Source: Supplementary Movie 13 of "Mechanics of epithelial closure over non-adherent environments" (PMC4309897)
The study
The authors grow sheets of human keratinocytes (HaCaT) on fibronectin patterns that leave a circular area coated with a polymer cells cannot adhere to, and study the mechanics of how the sheet behaves around and over such gaps.

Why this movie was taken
It tests the role of actomyosin contractility. A 100 μm diameter non-adhesive gap, already partly covered by cells, is filmed after addition of 50 μM blebbistatin, an inhibitor of actomyosin contractility. It is unsure whether the drug is added before or at the first frame. Single panel: phase contrast in grey with a red overlay. The red is not explained for this movie; elsewhere in the paper red marks the fibronectin-coated region. The printed clock runs from 00:00 to 04:32 hrs, about 4 min per frame. Scale bar probably 50 μm (caption for the blebbistatin movie).

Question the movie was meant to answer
Does inhibiting actomyosin contractility affect the cell front over a partially closed non-adhesive gap, and if so how and when?

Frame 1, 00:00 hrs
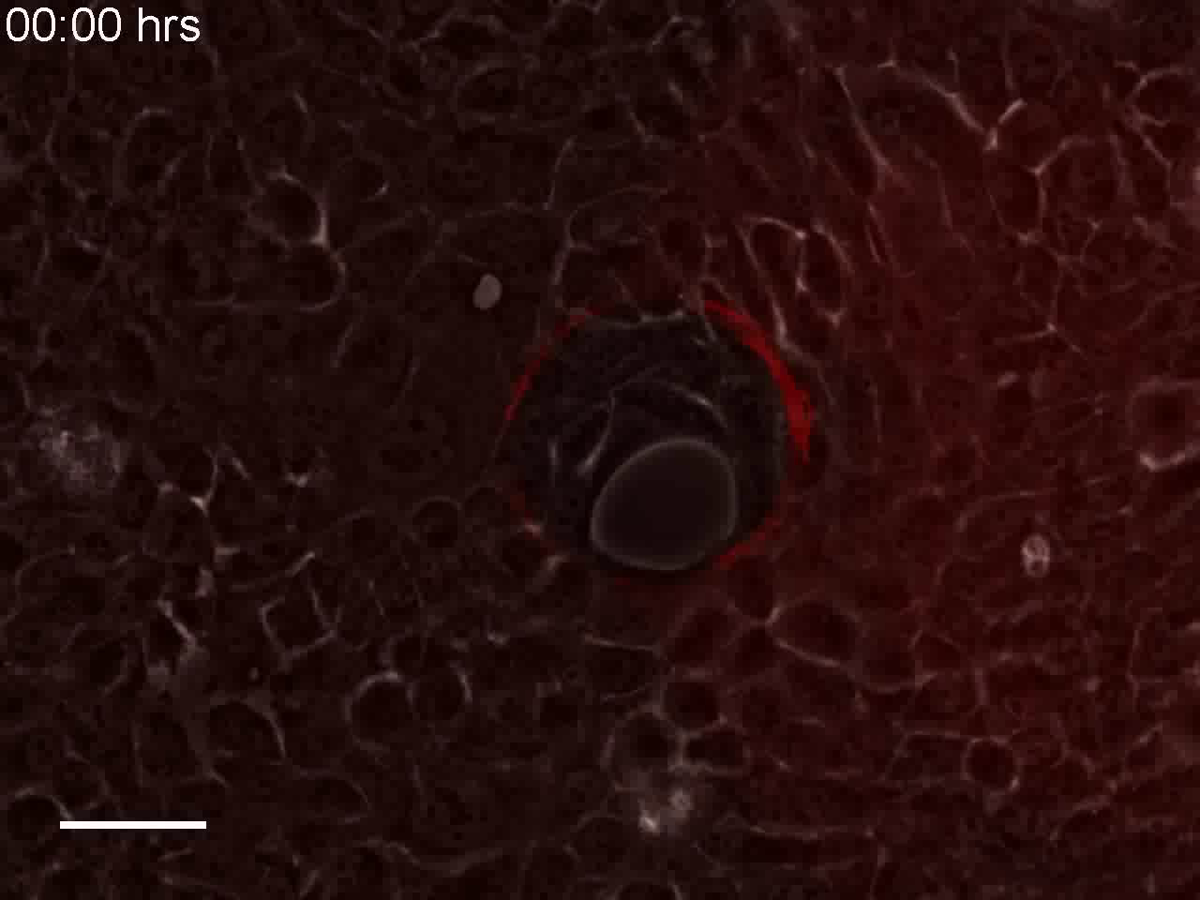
A confluent keratinocyte sheet is partway through bridging a disc it cannot grip. The cells hold on to fibronectin around the disc and to one another through junctions. Over the polymer the leading cells have no substrate to anchor lamellipodia, so they must advance as a suspended sheet held by their neighbours. In other epithelia actin and myosin II at a free edge form a multicellular cable that tightens like a purse string and leaves the edge smooth and rounded [PMC4510701], while myosin also sets tension through the rest of the sheet. Blebbistatin blocks myosin II's force-producing step but leaves actin polymerization largely available, so the test is whether the suspended front depends on contractility to advance or to hold its place.

At this point cells already cover most of the disc, whose rim is marked by the fibronectin signal. The remaining opening is about 45–50 μm across, roughly a fifth of the disc's area. It lies against one side of the rim, so closure has been lopsided, with most of the cover coming from the opposite side. Its smooth, rounded edge, without protruding fingers, suggests an edge under tension. In a companion movie of the same study, a suspended keratinocyte edge cut with a laser springs back within about two seconds, so such edges do carry tension, though myosin is not labelled here. One frame cannot show whether the drug is already acting.

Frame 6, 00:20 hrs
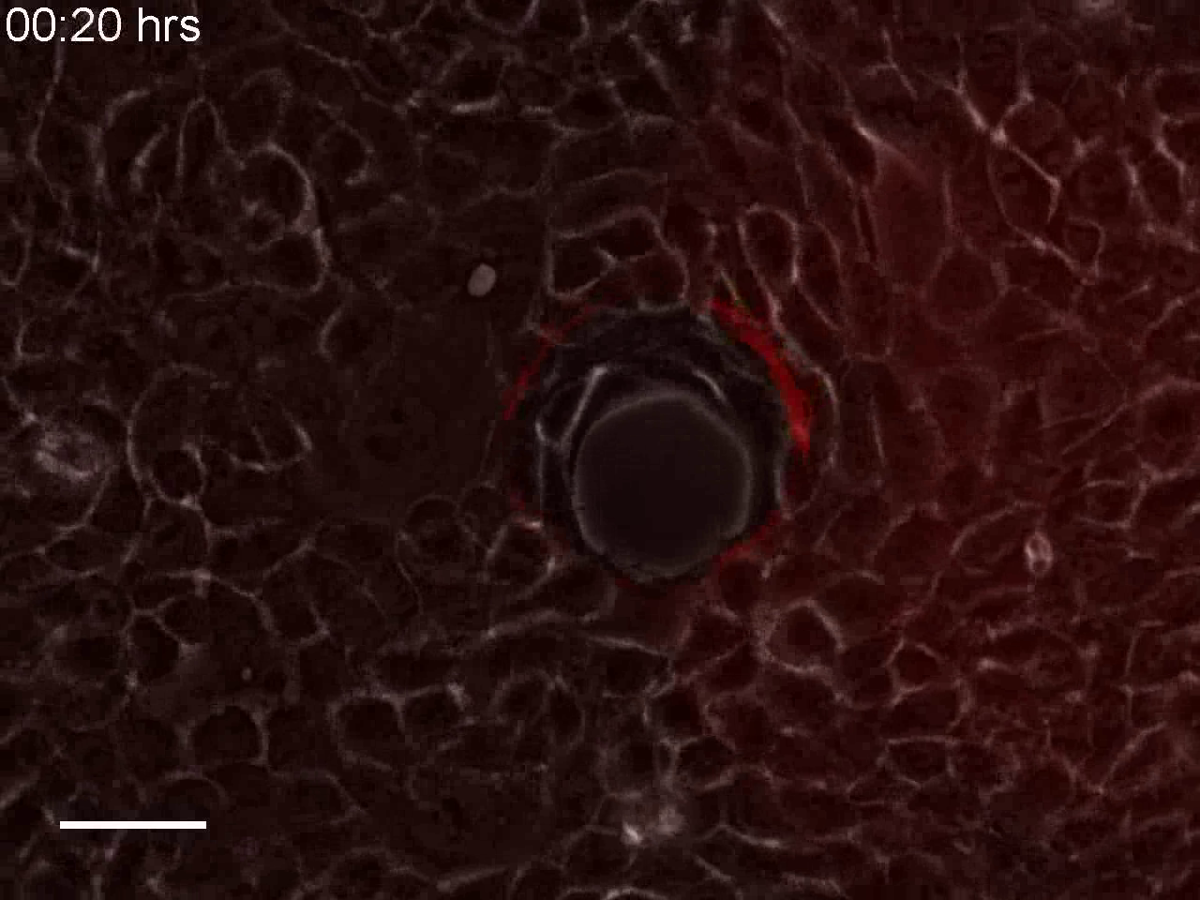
The suspended front is losing ground: instead of closing, the opening widens to about 60 μm across, and its area rises from roughly a fifth to well over a third of the disc. It changes little for the first 8 minutes, then opens abruptly, at about 1.2 μm per minute until 00:20. The cover retreats mostly on its broad side, by some 15–20 μm, while the opposite edge stays near the rim. The suspended cells are squeezed into a narrower, more creased band. Cells on fibronectin behind the broad side also move away from the gap, by about 4–8 μm, while cells on the far side move less, so the cover is both compressing and being carried outward.

This fits blebbistatin weakening the actomyosin tension that had held the edge inward. With no grip on the polymer, the cells cannot resist outward pull from the sheet, whether elastic recoil or traction by anchored neighbours. An onset after 8–12 minutes suits a drug added close to the first frame, since in melanoma cells blebbistatin acts with time constants of roughly 5–25 minutes depending on dose [PMC4886532], though the time of addition is uncertain. The edge remains rounded, so tension is probably reduced rather than abolished. In the study's untreated movie an opening of the same size re-widens by only about 4 μm in 24 minutes and then closes, so spontaneous retraction of this size is unlikely, though that gap is not a matched solvent control.

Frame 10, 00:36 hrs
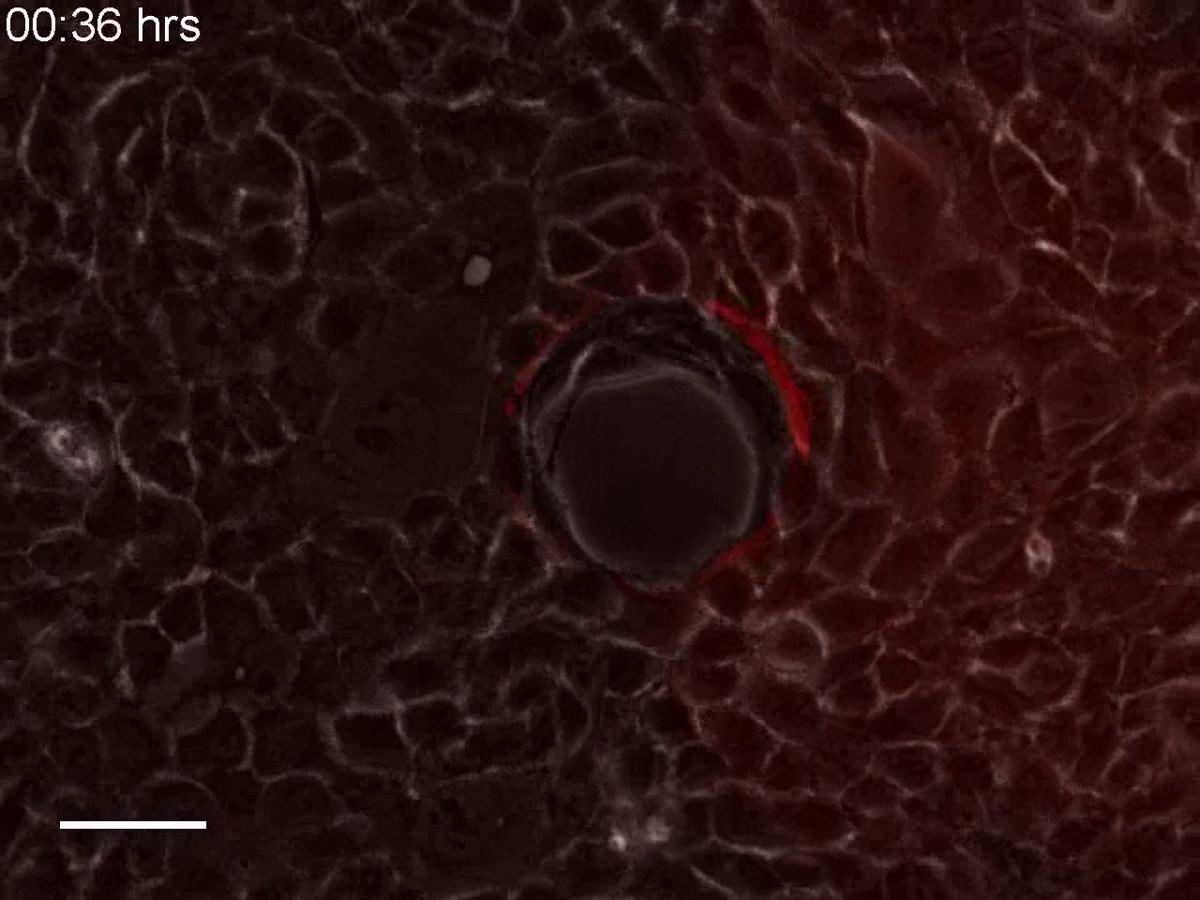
The suspended front keeps retreating, drawn toward an anchored sheet that is itself slipping away behind it. The opening widens from about 60 to 70 μm, so it now takes up about half of the disc. It grows in every interval, at roughly 0.6 μm per minute, about half the rate of the minutes just before. The broad side of the cover again gives up most ground, roughly 8–11 μm, while the opposite front has almost no cover left to lose and stays at the rim. The suspended cells are packed into a thinner, folded crescent but remain joined to the sheet, which argues for withdrawal rather than tearing. Behind the broad side, anchored cells move outward by 3–4 μm, less than half as far as the edge, so the cover is still shortening as well as being towed.

This sustained, smooth retreat supports loss of myosin-driven edge tension, with the cover drawn back toward its fibronectin anchors by residual pull from the sheet. The edge is also becoming slightly angular, with flatter stretches meeting at a corner on the retreating side. Tension along it may now be uneven, although folded cells beneath could also shape it. Blebbistatin need not act only on the cable, since it also weakens contractility in the cells that pull outward.

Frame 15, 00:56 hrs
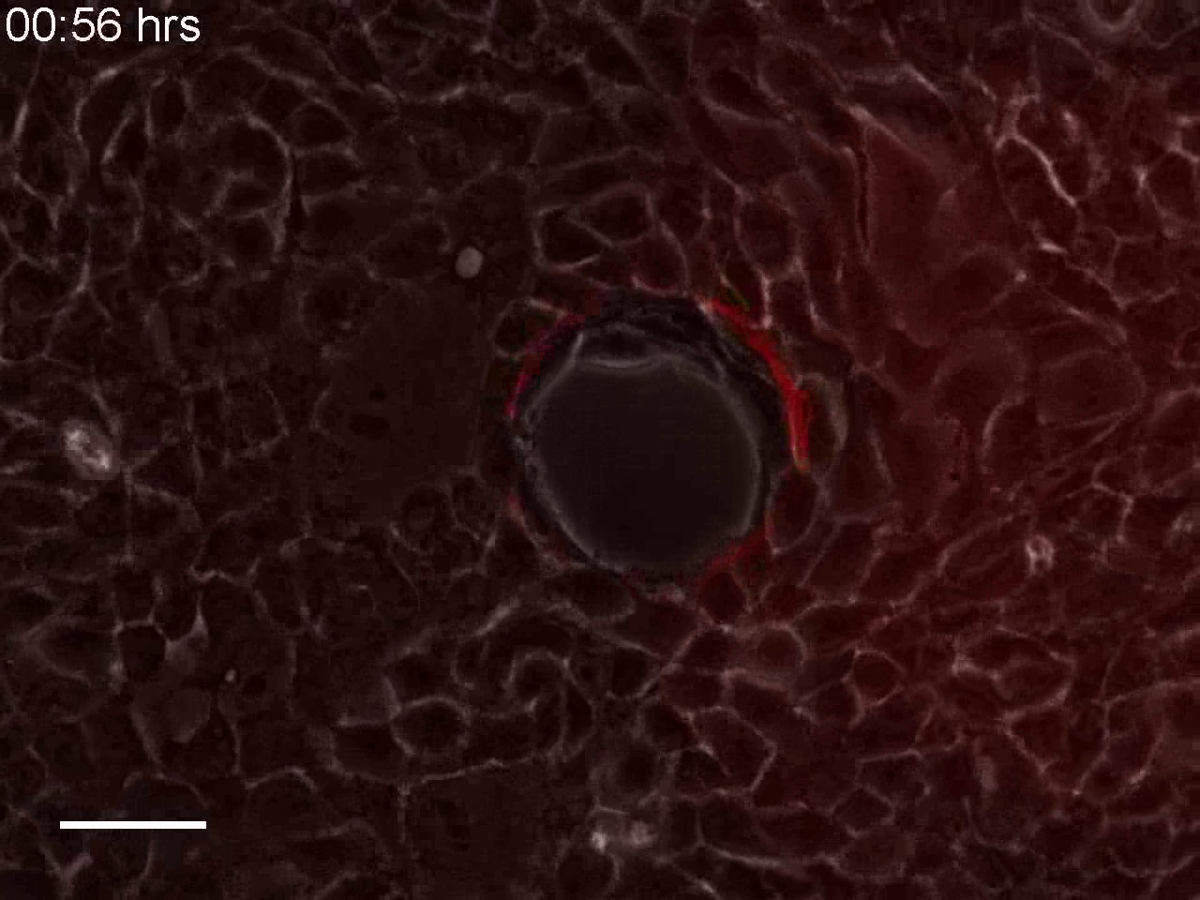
The suspended front is still retreating, but more slowly and now mainly along one flank. The opening grows from about 70 to roughly 77 μm across, about three fifths of the disc, at around 0.3 μm per minute, about half the earlier rate. The flank where the edge had made a corner draws back by about 10 μm, nearly to the rim, mostly by about 00:48, and the fold there disappears. The thickest part of the cover gives up only 4–5 μm and remains as a dark, creased band still joined to the sheet.

Loss of the corner suggests that a locally taut or folded stretch has given way, so the cover yields piece by piece rather than evenly. The slowing probably reflects dwindling recoil as the cover shortens, with packed cells resisting further compression; weaker pull from myosin-inhibited neighbours could contribute. Cells on fibronectin stay confluent but keep drifting, and those behind the thick cover and the yielding flank move outward by about 3–4 μm. In the thick part the edge is thus hardly outpacing the cells behind it: passive shortening is giving way to transport with the moving sheet.

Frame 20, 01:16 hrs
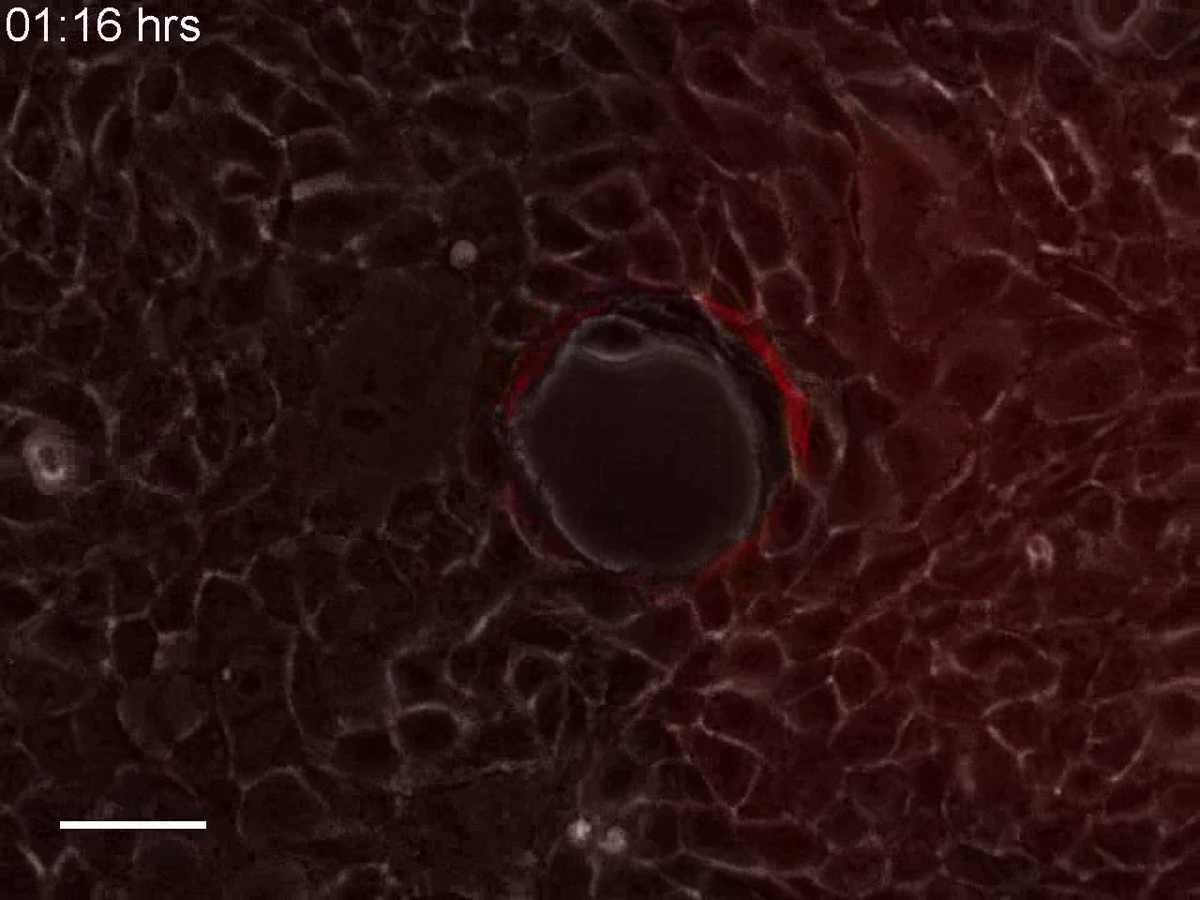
The suspended front keeps retreating at about half its previous overall rate, and where the cover is thickest it now moves with the sheet behind it. The opening grows from about 77 to 81 μm across, roughly 65% of the disc. The edge of the thick part gives up 3–4 μm in 20 minutes and the anchored cells just beyond it move outward by nearly the same distance, so contacts that lay at the rim pass onto fibronectin while the cover's width hardly changes. It is being carried off the polymer as a unit rather than compressed further. The flank still yields by 3–5 μm, while the side with the brightest fibronectin border keeps a strip of cover about 15 μm wide and scarcely moves.

In the thickest part, one cell or fold gradually rounds into a lobe that bulges into the opening, while the edge beside it draws back slightly. A taut contractile cable should flatten such a bulge, so it may mean weak or uneven edge tension, as expected if myosin is inhibited. A compressed cell rounding up, or a fold relaxing, could look similar. The surrounding keratinocytes remain confluent and mobile, so adhesion to fibronectin and to one another is largely preserved.

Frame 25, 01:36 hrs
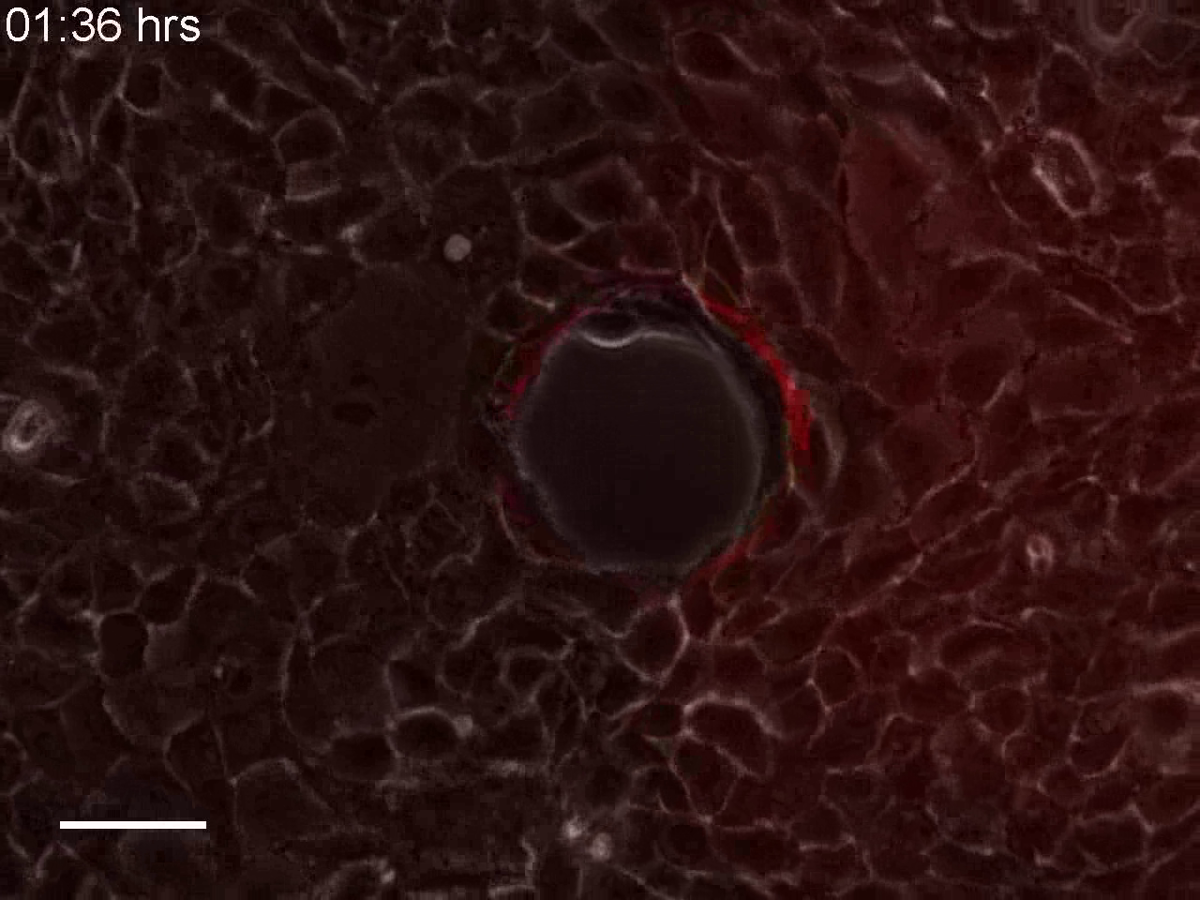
The suspended front continues its slow retreat at much the same pace as before, carried with the drifting sheet. The opening widens by about 3 μm, to roughly 84 μm across or 70% of the disc. The thick part of the cover and its neighbouring flank give up 4–5 μm, and the anchored cells just behind them move outward by about 3 μm, so most of this loss is shared motion rather than shortening of the cover. On the side with the brightest fibronectin border, a broad strip of cover still holds its place.

The lobe in the thickest part shrinks and flattens as its edge moves toward the rim. This weakens the idea that the bulge showed slack edge tension; it was probably a compressed cell or fold being slowly reabsorbed. Residual edge tension, cortical tension or pull from neighbouring cells could all flatten it, and the frames cannot separate these.

Cells on fibronectin keep remodelling and drift several micrometres, away from the gap behind the thick cover but partly toward it on the opposite side. The whole sheet is therefore flowing past the disc in one direction. It remains motile under the drug, while the unanchored front shows no renewed advance.

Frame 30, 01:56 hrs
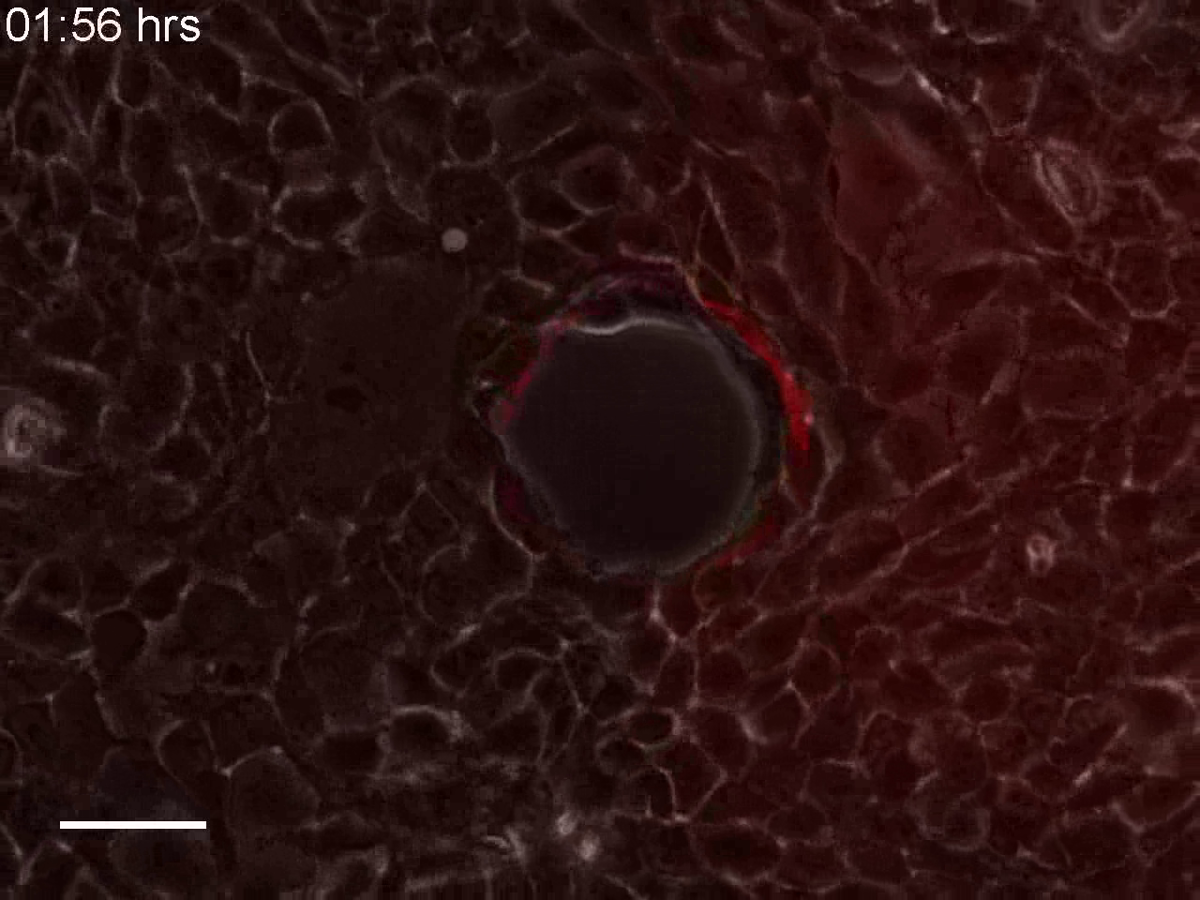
The suspended front is still being carried back. The opening widens by about 3 μm, to roughly 87 μm across, or about three quarters of the disc. The lobe flattens gradually into a shallow, slightly wavy edge about 4–5 μm nearer the rim, and the neighbouring flank gives up ground until it almost meets its fibronectin border. The anchored cells just beyond these stretches move outward by the same 4–5 μm, so cover and anchored sheet travel together onto fibronectin. The opposite front, still with a strip of cover, hardly moves, even though cells behind it drift toward the gap by 1–3 μm.

The anchored cells beyond one flank lengthen, and their contacts straighten into long oblique lines pointing partly toward the gap. This could reflect pull through the sheet, crawling, or shape change under weakened contractility; without force measurements these cannot be separated. The keratinocytes stay joined and motile on fibronectin, yet none of this remodelling produces advance over the polymer.

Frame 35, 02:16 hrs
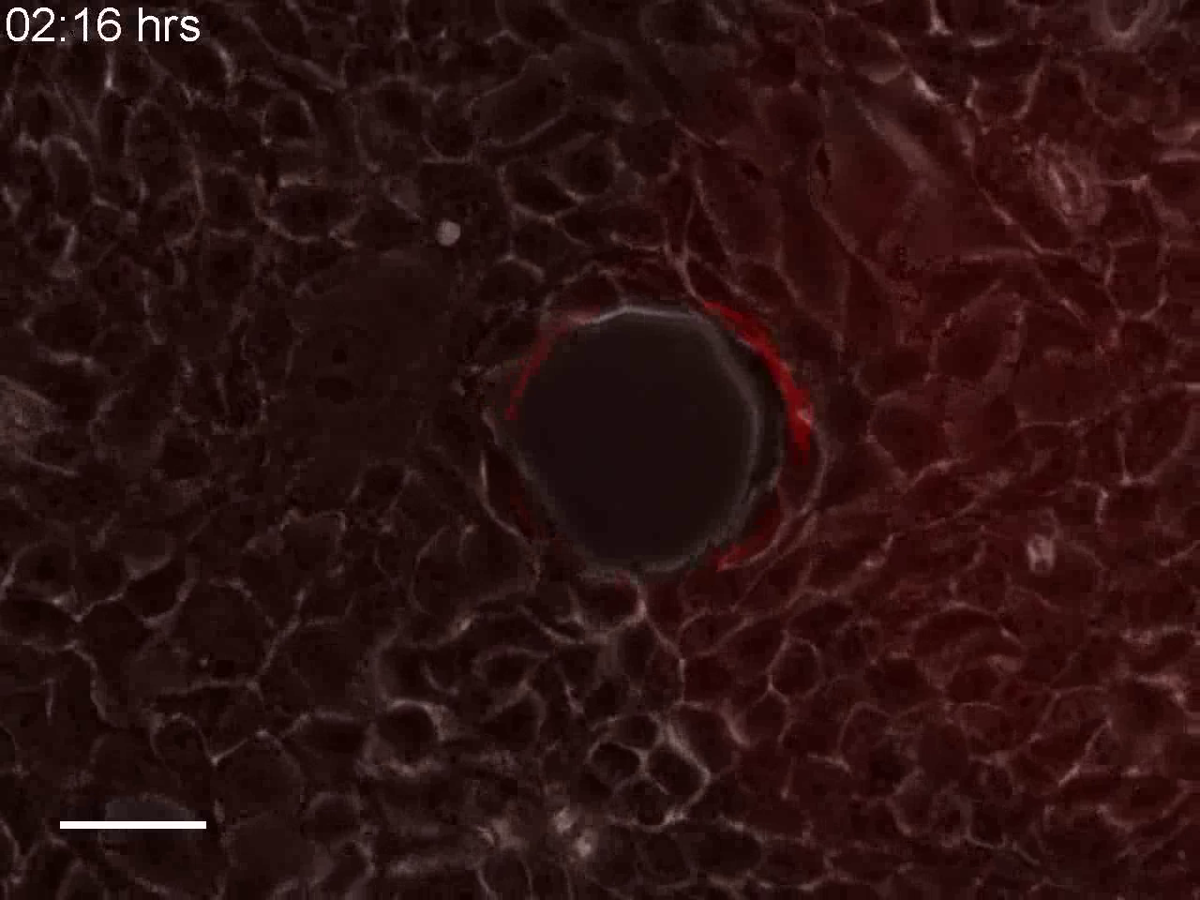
The suspended front is still withdrawing slowly, and the thick part of the cover is now close to its fibronectin border. The edge there gives up another 4–5 μm, gradually rather than in one snap, while the opposite strip and the flanks hardly move. The opening reaches roughly 85–88 μm across, about three quarters of the disc. The lobe is gone, and the dark, creased band has thinned until ordinary cell outlines lie just behind the edge. The folded cover has probably been drawn back into the anchored sheet and spread out there, though cells could also be sliding beneath one another.

The edge now runs in flatter stretches that meet at blunt corners. Residual edge tension between points of firmer anchorage could produce this, as could the borders of individual cells. On fibronectin, the long oblique contacts become less straight, so that stretch was not simply building up. Cells at one side shift several micrometres toward the rim yet stop there, so motility on fibronectin still does not restore bridging.

